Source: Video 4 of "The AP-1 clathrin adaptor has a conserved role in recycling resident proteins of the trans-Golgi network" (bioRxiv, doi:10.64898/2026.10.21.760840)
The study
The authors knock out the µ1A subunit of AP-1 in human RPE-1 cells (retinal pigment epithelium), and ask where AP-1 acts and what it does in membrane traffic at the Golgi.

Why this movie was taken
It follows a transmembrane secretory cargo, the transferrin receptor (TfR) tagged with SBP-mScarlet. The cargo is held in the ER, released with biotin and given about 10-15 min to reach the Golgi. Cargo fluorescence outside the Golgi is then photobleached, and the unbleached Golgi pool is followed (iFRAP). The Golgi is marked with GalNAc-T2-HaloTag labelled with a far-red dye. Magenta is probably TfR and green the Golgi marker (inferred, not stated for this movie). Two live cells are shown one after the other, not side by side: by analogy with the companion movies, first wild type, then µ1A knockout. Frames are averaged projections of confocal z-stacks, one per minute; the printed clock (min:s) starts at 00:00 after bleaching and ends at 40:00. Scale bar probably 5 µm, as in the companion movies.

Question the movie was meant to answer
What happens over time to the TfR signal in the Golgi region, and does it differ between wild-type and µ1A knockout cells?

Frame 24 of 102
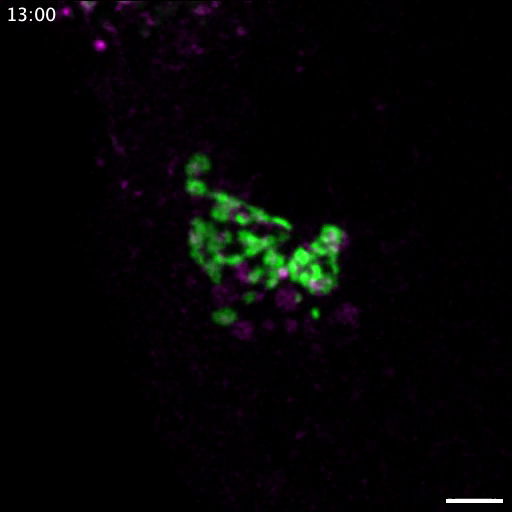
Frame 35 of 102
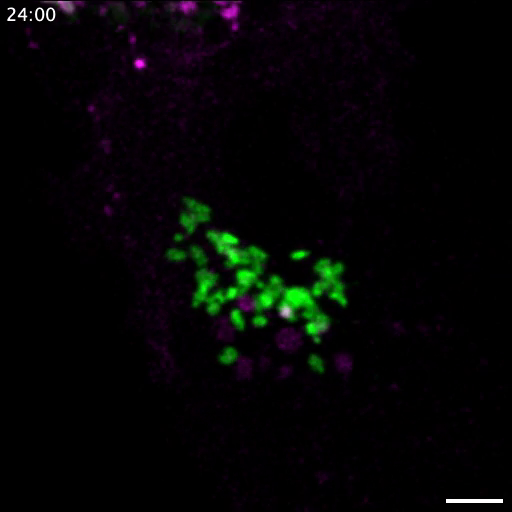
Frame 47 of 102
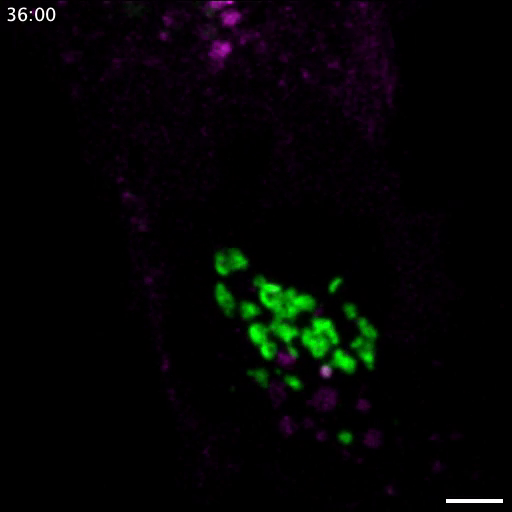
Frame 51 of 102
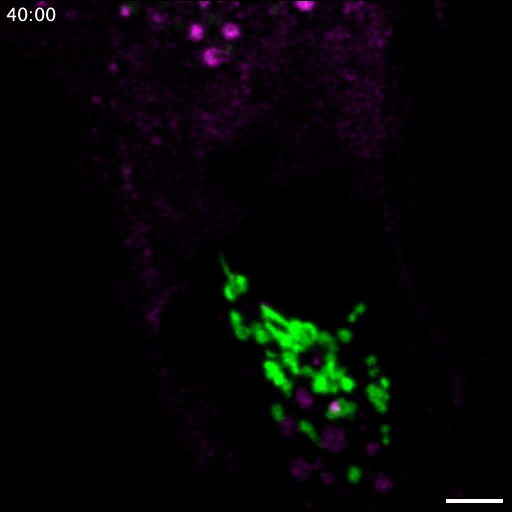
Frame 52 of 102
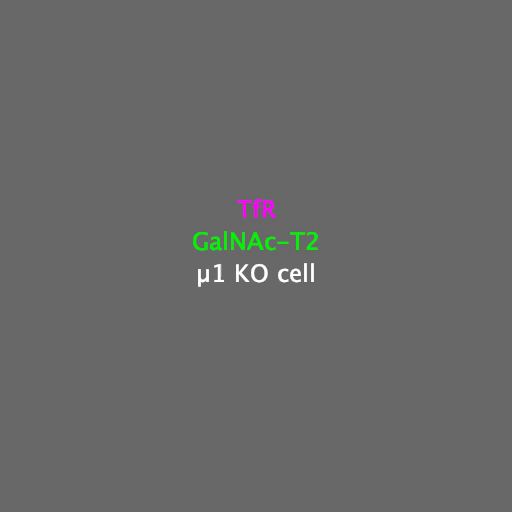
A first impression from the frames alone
The wild-type Golgi loses more TfR, yet the visible TfR outside it is much fainter than in the knockout. By 13-18 min the wild-type Golgi has lost 80-90% of its TfR but the cytoplasm is almost dark. The knockout has lost only 40-55% and already shows a dense haze of spots and streaks. If display settings and starting loads are similar, exported TfR has different fates: rapid dilution over the surface in wild type, and retention in intracellular carriers or endosomes without AP-1. That would place part of the defect after Golgi exit. Different cell area, height, field coverage, bleaching or scaling could also explain it.

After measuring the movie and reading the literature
Dark wild-type cytoplasm: probably imaging limits, not proven
In the one normal cell shown, a receptor that has left the Golgi looks much fainter than in the one cell lacking AP-1, but the missing light is only about 2% of the display range per pixel and part of it turns up late in the movie, so the comparison cannot show that the receptor meets a different fate.

The test that would settle this, raw whole-cell sums with surface labelling in several cells, cannot be run: the movie holds one wild-type and one knockout cell, and no other movie opened repeats TfR iFRAP (0 of 5).

Within that pair the observation is real. At 13 min the Golgi zone keeps 24% of its TfR in wild type and 72% in the knockout, while the mean outside is 2.4 versus 4.9 grey levels. For about 1.5 million units lost, 0.46 million appears outside in wild type and 1.48 million in the knockout.

Whether the exported receptor meets a different fate is untested. The wild-type shortfall is 4-5 grey levels per pixel, about 2% of the display range, on a background clipped to zero. Brightened, that cell contains fine haze and sends out tubules. Between 35 and 39 min its outside signal nearly doubles although its Golgi is almost empty; about half the rise is area newly in view and the rest is brightening of the same strip of cell. By 40 min the budgets are closer, 0.55 and 0.73, and brightness within the occupied area is nearly equal, 8.7 and 9.9. The Methods fit this reading: stacks set to cover the Golgi, deconvolution, and knockout imaging starting about 6 min later.

Several measurements go against my reading. Clipping alone does not reproduce the deficit; it needs two- to threefold dilution plus a floor of 5-7 levels, values I chose. The wild-type footprint in view is not larger than the knockout's. Knockout haze is graded toward the Golgi. Mutant furin at 13 min recovers 0.80 in knockout and 0.40 in wild type, although at matched loss both give 0.57 and wild-type mutant CPD gives 0.83. The green Golgi signal also brightens during the late return, so focus may contribute. Against retention, the share of light in spots is lower in the knockout.

The paper plots only Golgi TfR (Figure 1E; Figure 8 likewise for furin and CPD) and shows a boosted knockout frame with the haze uncommented (1F). The knockout shown is slower than the plotted mean. The nearest paper I opened, PMC11567898, already reports retention of newly made TfR in ARF1/Rab11 tubules in AP-1 knockout HeLa cells; only a budget would be new, and this one is unreliable. I put dilution, view and clipping at about 50%, retention as main cause at about 30%.

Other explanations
(1) TfR held in carriers or recycling endosomes after Golgi exit without AP-1, as the main cause (about 30%). For: KO spots, streaks, tubules, haze graded toward the Golgi, fixed-time mutant furin, published ARF1/Rab11 tubule retention in HeLa. Against: no surface or endosome marker; share of outside light in local spots is lower in KO than WT, also with the top strip removed (13 min 0.28 vs 0.40; 30 min 0.20 vs 0.35), though a crowded haze lowers this measure; footprint brightness nearly equal by 40 min.
(2) Focus, z coverage or cell-height change as main cause (about 10%): the Golgi moves y 216 to 359 and its green core brightens late; z position cannot be checked in a projection.
(3) Photobleaching or degradation of exported TfR in WT (about 5%): middle-ranked dim spheres stay about 40-59 from 14 to 34 min, with lower values at 38; not tracked individually, identity unknown.
(4) Display gain or starting load alone (about 5%): starting core means match (177, 178), and a within-cell ratio cancels gain but not a floor.
Incomplete bleaching in KO contributes (t0 outside 235k vs 112k) but the gain of 1.3-1.5 M is far larger.

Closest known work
Nearest, PMC11567898 (passages opened): AP1µA KO HeLa; TfR-RUSH retained in long perinuclear ARF1/Rab11 tubules, delayed TGN exit, transferrin longer in ARF1 compartments. Same: cargo, perturbation, retention idea. Differs: HeLa, no iFRAP budget. Left as new: only an outside-versus-lost budget in RPE-1, from 1 cell pair and not reliable. 
PMC10996651 (passages opened): AP-1 on Golgi-to-surface tubular carriers and transferrin-containing endosomes; favours a retrograde role; no such TfR budget in passages read. 
PMC13408501 (opening only): recycling-endosome maturation in GPI-anchored protein transport. PMC2845799 (opening only): AP-1 rerouting and CIMPR.

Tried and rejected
Absence of contrast: rejected, it is present. Floor alone: rejected as sufficient. Wider in-field spread in WT: not supported by footprint area. Late return as pure drift: rejected, a cell-frame strip also brightens; a focus change is not excluded. Photobleaching: no support. Spot share as retention signature: opposite direction, unchanged after removing the bright top strip. Genotype sorting in furin/CPD: none at matched loss, present for mutant furin at 13 min; the red-only mask is unstable late (KO mutant furin 0.43 then 0.62) and Figure 8 data are bleach corrected. KO wild-type furin (0.92 at 13 min) and WT wild-type furin (1.15) also both recover well. ESCargo shows no outside gain in WT and almost none in KO up to 10 min (rest truncated), as secretion predicts.

